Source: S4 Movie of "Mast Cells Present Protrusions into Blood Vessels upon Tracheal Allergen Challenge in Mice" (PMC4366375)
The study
The authors slit open freshly excised mouse tracheas, keep them alive in warm, oxygenated medium, and use multiphoton microscopy to compare where mast cells and dendritic cells sit and how they behave, with or without prior ovalbumin allergen challenge.

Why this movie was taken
It is part of the description of how mast cells behave in their surroundings. Mast cells are labelled on their surface with Alexa 647 anti-ovalbumin IgE (pink/magenta); blood vessels are labelled with anti-CD31-PE (red). The same data are shown in three views: probably XY at top left, with two side views through the depth of the tissue at top right and bottom left; the bottom right is empty. Thin yellow and white lines are viewer guides. Scale bar 10 µm. There are 21 frames and no printed clock; the paper gives 20 s to 1 min between stacks for its live imaging in general. The caption does not say whether this trachea was allergen-challenged or control.

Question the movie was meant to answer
How do mast cells and any extensions they have behave over time, and where do they lie relative to the nearby blood vessel?

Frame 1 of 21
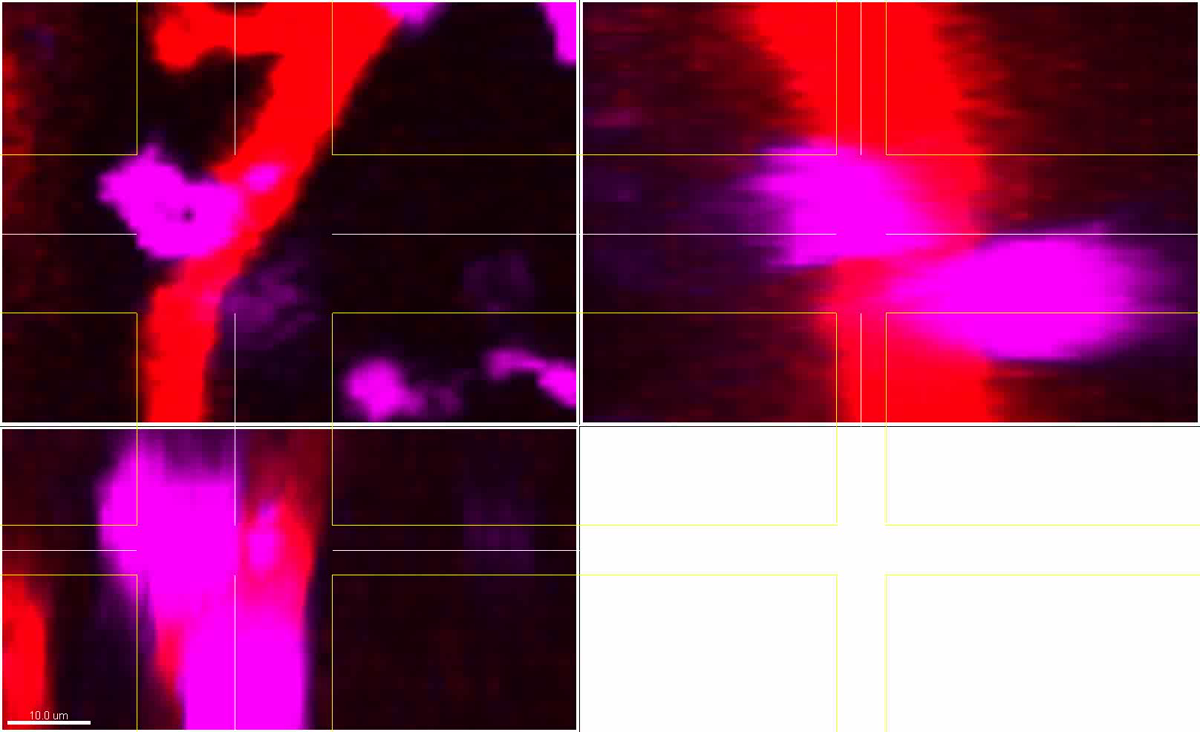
Mast cells are resident immune sentinels in the tracheal wall. They hold IgE on their high-affinity receptor, FcεRI, so that an allergen crosslinking that IgE triggers release of histamine and other mediators, which make nearby vessels leak. The labelled anti-ovalbumin IgE therefore outlines cells that have captured antibody, and CD31 marks the endothelium. In other tissues, perivascular mast cells have been reported to extend processes into vessels and take up circulating IgE. This movie can test whether these cells crawl, stay anchored or move only their extensions, and how those relate to the vessel wall.

At the start, a mast cell roughly 15 µm across lies against a branching microvessel about 8–10 µm wide, probably a capillary or small venule. Its irregular, lobed body bends toward the endothelium, and a small IgE-positive patch overlaps the vessel in the section, possibly the tip of an extension. The side views place a second mast cell at another depth, on the opposite side of the vessel, while other IgE-bearing cells, some elongated, lie farther away. Blurring through depth means overlap cannot yet distinguish contact from penetration into the lumen, and a single frame says nothing about motility or allergen activation.

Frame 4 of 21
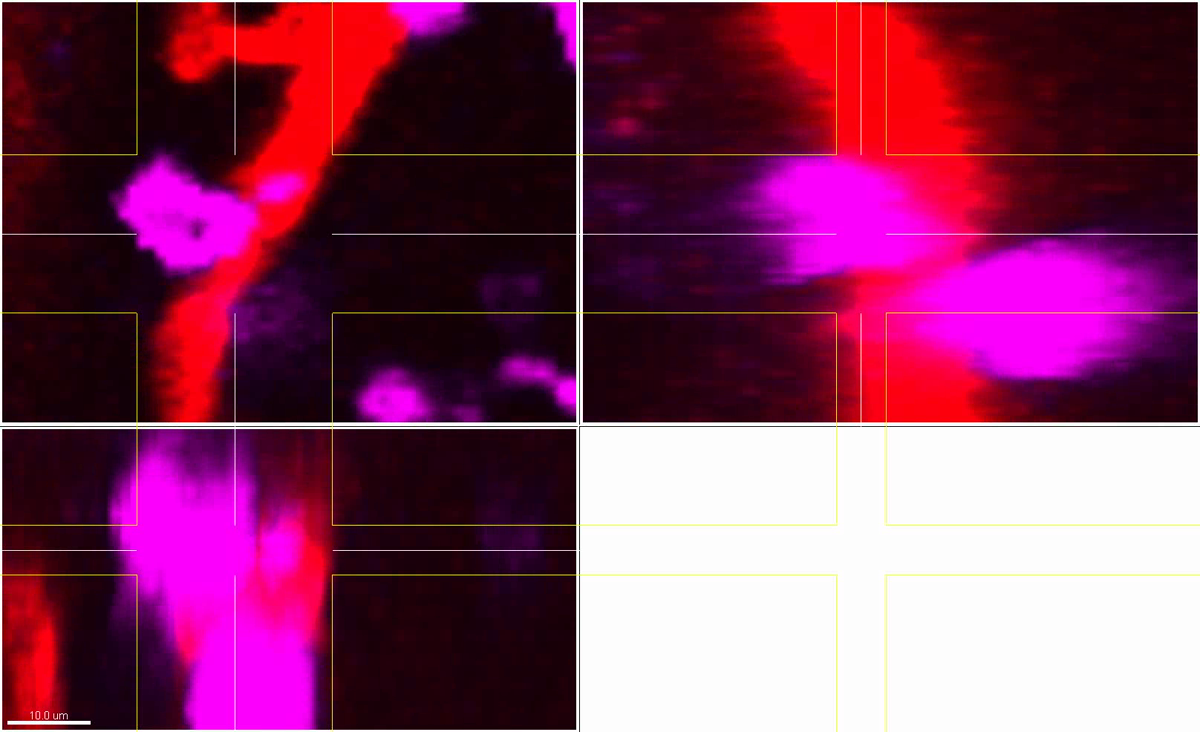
The mast cell stays anchored beside the microvessel and does not crawl along or away from it. Its body, the vessel branches and the neighbouring IgE-bearing cells all shift about 2 µm the same way, so the tissue is moving as a block and carrying the cells with it. Relative to the endothelium, the cell keeps its place and its broad, lobed shape, including a pointed corner on the side toward the vessel branch, with only slight changes at its margin. Adhesion to matrix or to the vessel wall would explain this, although at 20 s to 1 min per stack, these few minutes or less could miss slow migration.

The small IgE-positive patch persists over the vessel and travels with it, so it is a stable structure rather than a passing fleck. Weak IgE signal already bridges the narrow space between patch and body, so the patch is probably the end of a short process that is attached to the cell, its thin neck hard to see against strong CD31. It looks slightly more elongated across the vessel, perhaps a flexing extension, but a small change in the sampled plane could do the same. The side view still cannot separate wall contact from entry into the lumen.

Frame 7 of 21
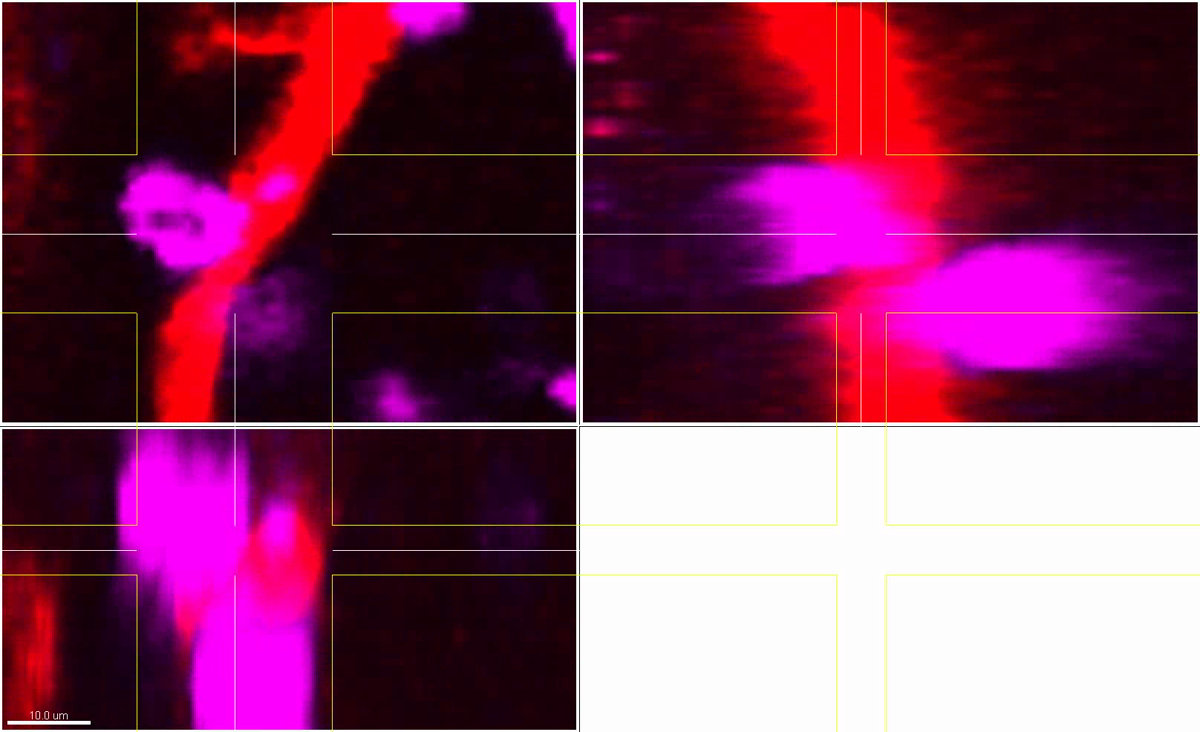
The perivascular mast cell holds its position on the microvessel while the tissue shifts as a block, now mainly in depth. In the side views both mast cells and the endothelium move the same way by about 3 µm, nearly all of it in the last step, and keep their spacing. The optical section therefore cuts a different level, closer to the middle of the vessel, which explains why the side branch and distant cells fade while a faint cell beside the vessel strengthens; these are not cells leaving or arriving.

The mast cell now shows a clearer unlabelled interior inside an IgE-positive rim, as expected for IgE held on surface FcεRI, with the nucleus and granule-filled cytoplasm unstained. This gives no sign of degranulation. The pointed corner on its branch side looks blunter, which may be the new plane or a small local retraction.

The IgE-positive patch stays with the vessel but looks more compact, so the change in section weakens the earlier suggestion of flexing. In the side view it lies toward one face of the vessel, flanked by CD31. That fits a process pressed into the wall, but it would also fit one that has entered, and the side view appears to combine about 18 µm along the vessel, so some of that CD31 may come from elsewhere.

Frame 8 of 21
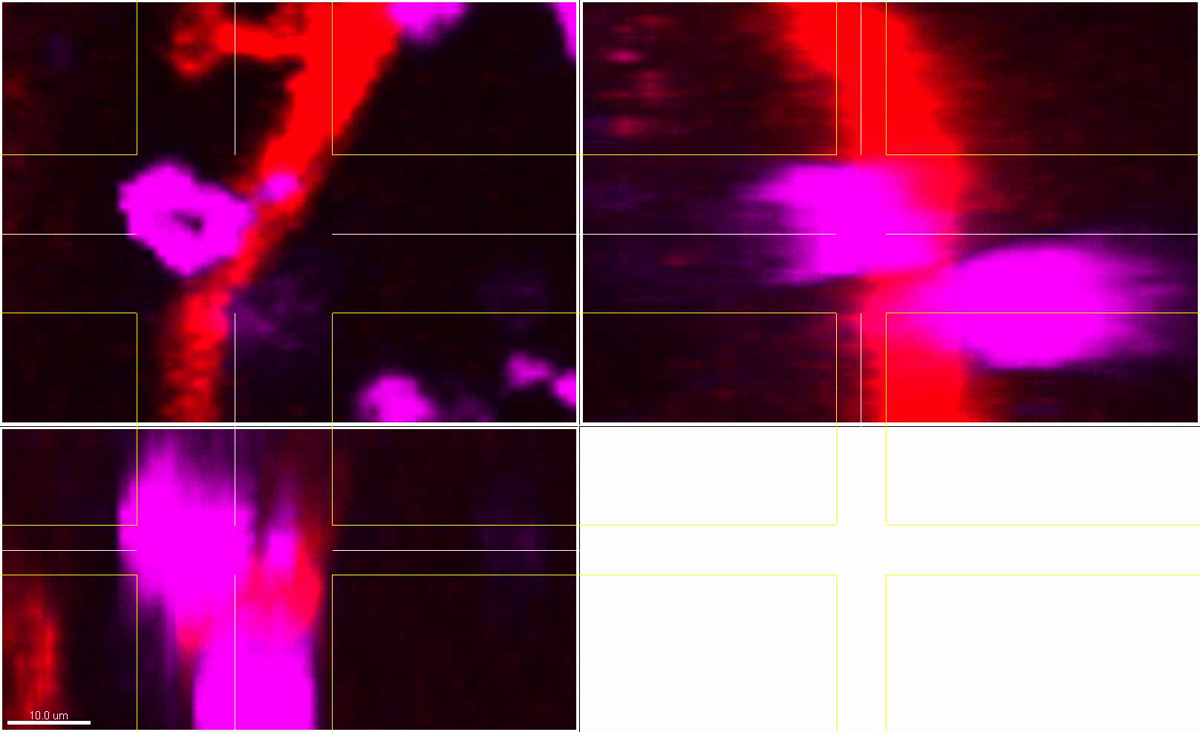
The mast cell remains anchored to the microvessel as the tissue swings back in depth: both mast cells and the endothelium move about 2–3 µm together, undoing the previous shift, with their spacing preserved. The section therefore returns to the level it sampled before that shift, nearer one face of the vessel. This explains why the mast cell on the opposite side almost drops out and the side branch and distant cells strengthen. The CD31-labelled vessel looks narrower and patchier than it did earlier at this same level, so the label has probably also bleached; constriction is not needed.

Because the level is restored, the cell's shape can be compared directly. The pointed corner on its branch side stays blunt, so the cell has probably drawn in a small surface lobe, by no more than about 1 µm, while its attachment held.

The IgE-positive patch lies almost against the cell body, and the weak link between them is easier to see where CD31 is thinner. It is probably the end of a short process reaching over the vessel, unmasked rather than newly grown. In the side view it sits toward one face of the vessel with CD31 beside it, but blur and the thickness of tissue combined there leave wall contact and luminal entry both open.

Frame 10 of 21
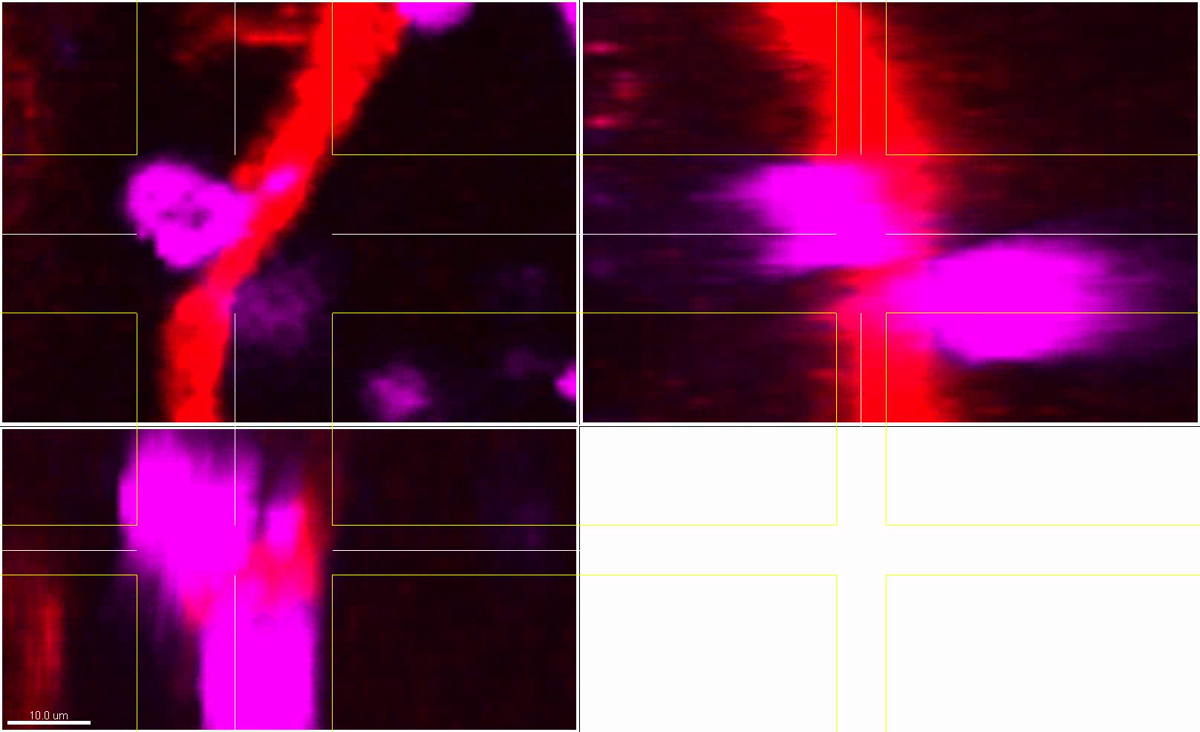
The mast cell keeps its grip on the microvessel while the tissue drifts back in depth. Both mast cells and the endothelium move together by about 2–3 µm in the side views, almost all of it in the first of the two steps, reversing the previous shift, and their spacing holds. As the section returns toward the middle of the vessel, the CD31-labelled wall becomes continuous again, supporting the view that its earlier thinning was not constriction. The mast cell on the opposite side faintly reappears and the distant cells dim for the same reason.

The IgE-positive process persists through this change of level. It now looks elongated over the endothelium, and weak IgE signal still bridges it to the cell body, which strengthens the case for a short, stable extension over new outgrowth. In side view CD31 lies beside and beneath its tip. The tip could sit in a groove in the wall, but that view combines tissue along the vessel as well as blurring depth, so it cannot exclude entry into the lumen. The cell's mottled interior probably reflects the new plane, not degranulation.

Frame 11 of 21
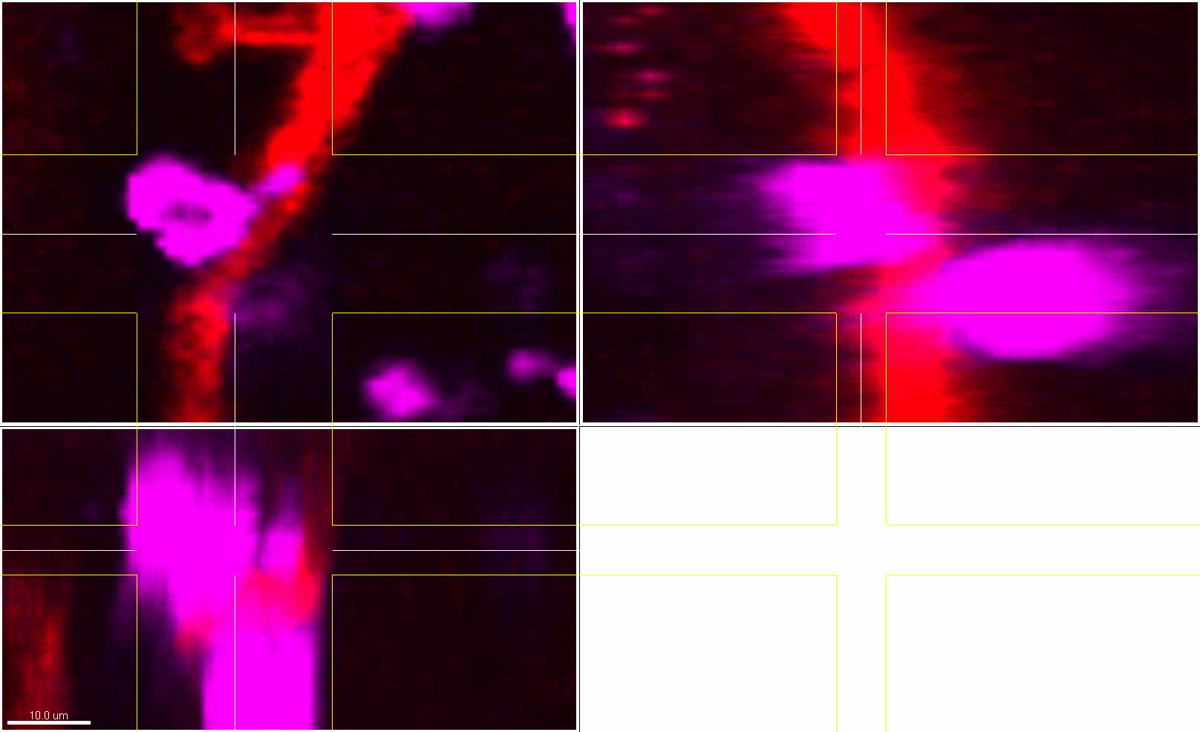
The mast cell stays anchored to the microvessel while the tissue swings back in depth: both mast cells and the endothelium move together by about 3 µm in the side views, keeping their spacing. The section again cuts near one face of the vessel, so the CD31-labelled wall looks thin and patchy, the mast cell on the opposite side dims, and the side branch and distant cells strengthen, much as they did in frame 8. That repeat points to reversible tissue motion rather than constriction or migration. CD31 is weaker than at earlier visits to this level, and it has faded steadily through the side views too, as progressive bleaching of PE would do.

The IgE-positive process remains joined to the cell body by a narrow bridge, now stronger than at any time since the movie's opening frames. A link that survives several changes of level favours a persistent short extension over one that grows and retracts. CD31 still flanks and underlies its tip in side view, though luminal entry remains unresolved. The unlabelled interior is clear again inside its IgE-positive rim, so its mottling at frame 10 was probably a matter of plane.

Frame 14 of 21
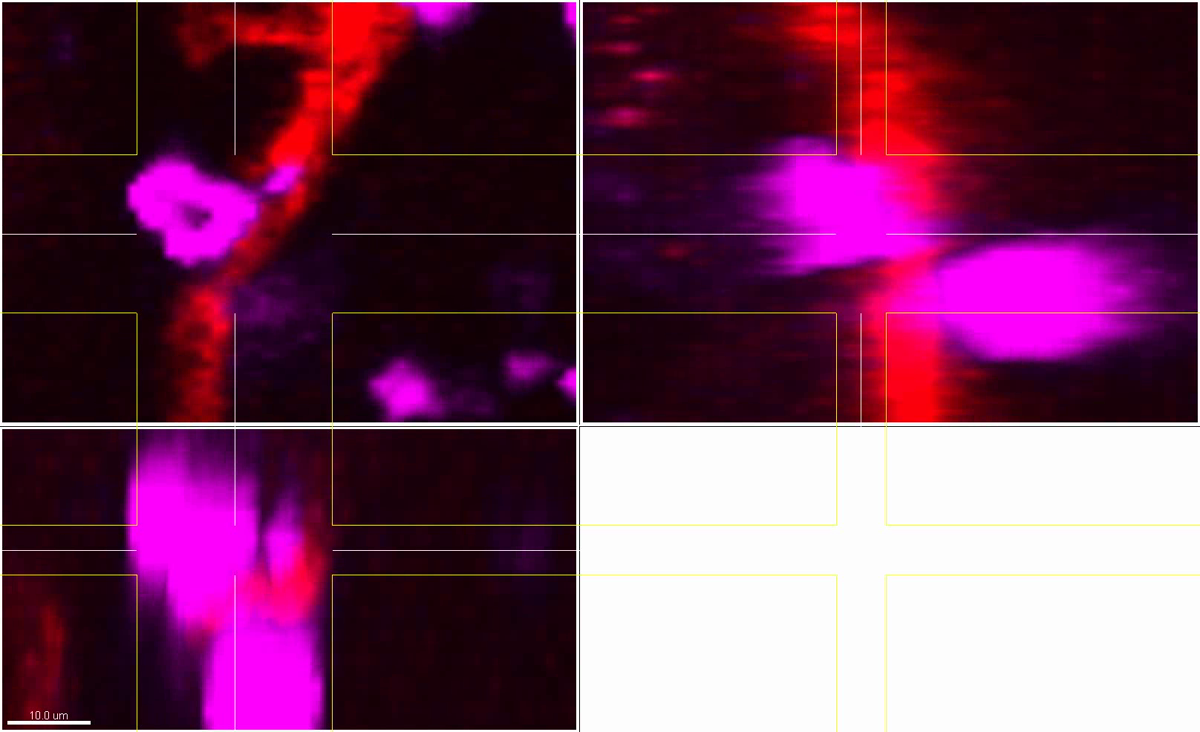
The mast cell stays anchored and its process holds its place on the microvessel, but the body briefly pushes out a lobe. The tissue is steadier in depth than before, so this is a cleaner test of the cell's own movement. In the last step, the body's branch-side margin extends by about 2–2.5 µm at a depth away from the current section, while its opposite margin at the same depth hardly moves. Block movement would shift both margins, so this is probably a local protrusion of the cell surface, driven by actin or by blebbing; distortion during the scan is less likely but possible. The cell does not advance with it.

The IgE-positive process, about 5 µm long, remains linked to the body by the same narrow bridge in every frame, probably for 1–3 minutes, which supports a maintained attachment rather than rapid probing. The tip looks slightly slimmer by the end, but a small change of plane could explain this as well as partial retraction.

In side view a dark gap separates much of the tip from the cell body, while CD31 lies beneath and beside it, with entry into the lumen unproven. The unlabelled interior is smaller and sharper inside an intact IgE-positive rim, with no sign of degranulation, although released granules would not be labelled here.

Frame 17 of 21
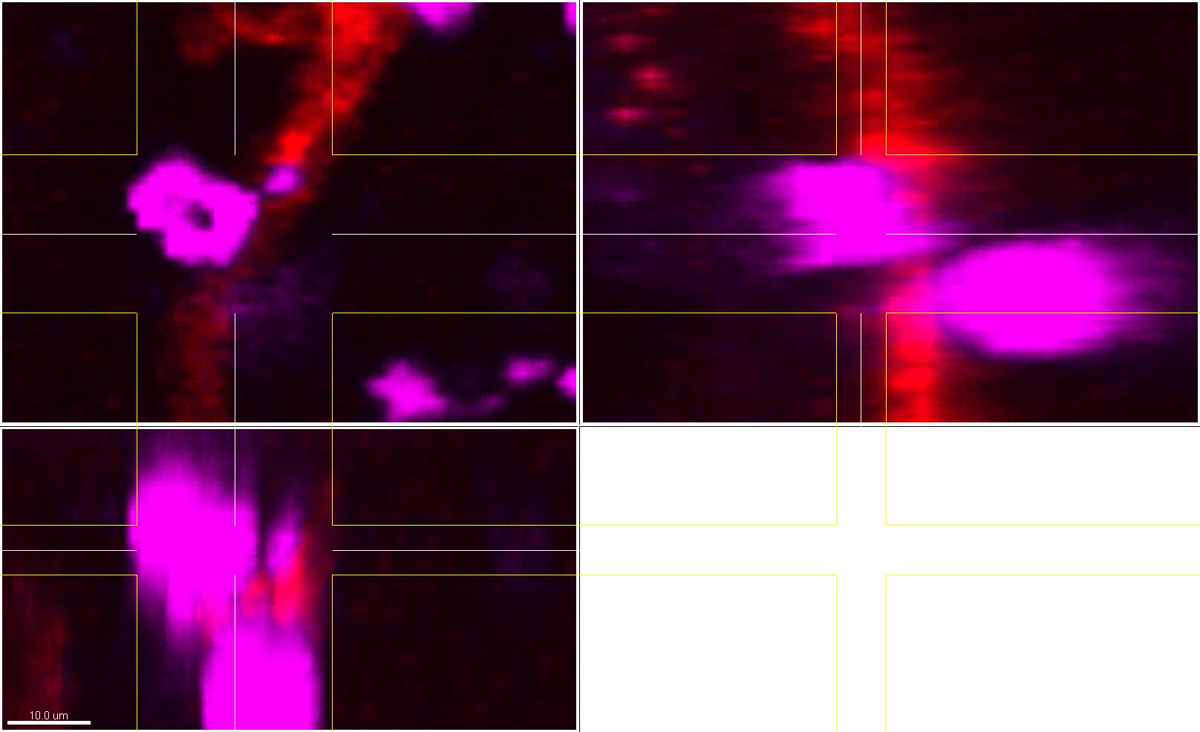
The perivascular mast cell stays anchored and takes back the lobe it had just extended. In side view, the branch-side margin at a depth away from the current section draws in by about 3 µm, a little in each frame, while the opposite edge moves far less; the body ends no taller than before the lobe appeared. A change confined to one margin is hard to explain by block movement of the tissue, so this is probably withdrawal of a short-lived protrusion, perhaps by cortical actomyosin. At 1–3 minutes for the interval, that is about 1–3 µm/min. A lobe leaving the sampled region remains possible.

The short process keeps its place over the vessel, though its link to the body is fainter than before. Its tip is more compact, and CD31 still lies beneath and beside it, so partial shortening is possible but entry into the lumen is not shown. CD31 weakens along the vessel, including in side view, while the vessel's depth hardly changes; PE bleaching is likelier than constriction. The unlabelled interior persists, with no sign of degranulation.

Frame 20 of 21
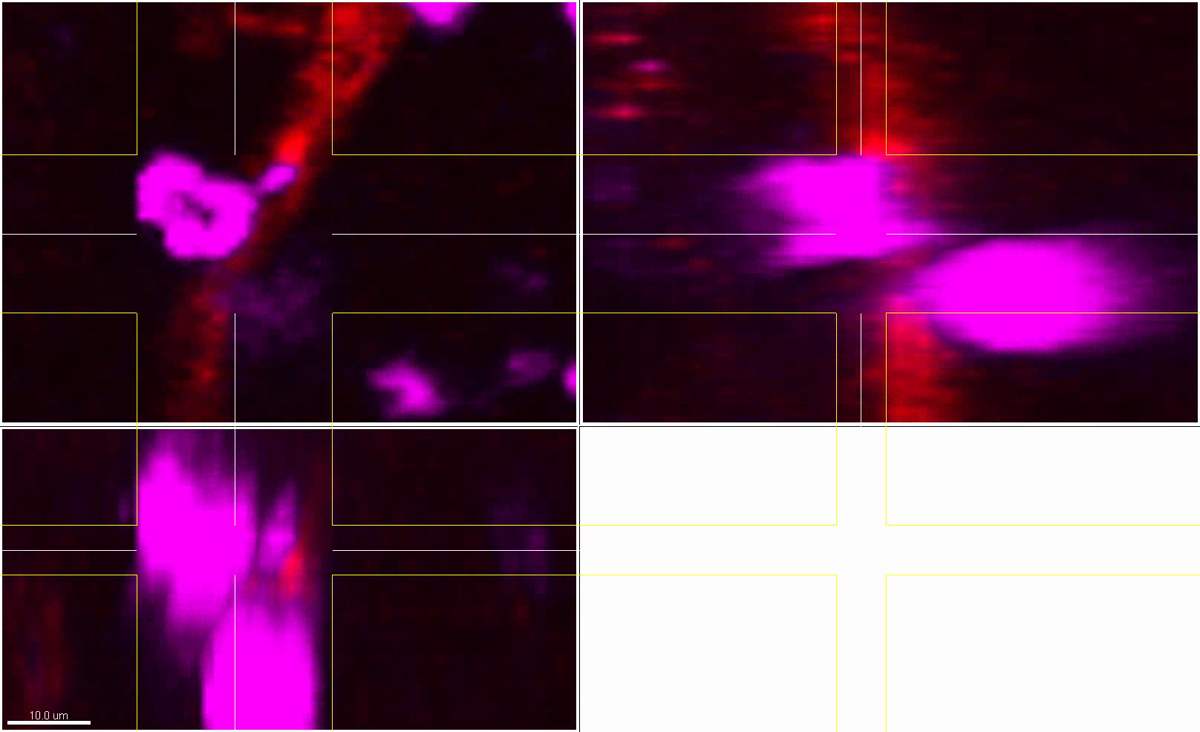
The mast cell stays anchored to the microvessel while its surface keeps changing on a small scale. Its margin facing away from the vessel draws in by about 1 µm, mainly in the last step, and the concavity between its two lobes looks deeper, so the body becomes more bean-shaped. The vessel-side edge barely shifts along the same axis, which probably means local cortical remodelling. However, both mast cells also shift about 1 µm in depth in that last step, so a changed section may contribute, and fading IgE label could trim the apparent edge. The lobe withdrawn by frame 17 does not reappear, and the body keeps its reduced outline at that depth.

The process is again slender and plainly joined to the body, which weakens the suggestion of shortening at frame 17 and favours a maintained vessel-directed extension. CD31 still borders its tip, but lumen entry remains unproven. CD31 dims further in the side views while the vessel's course persists, fitting bleaching better than constriction.

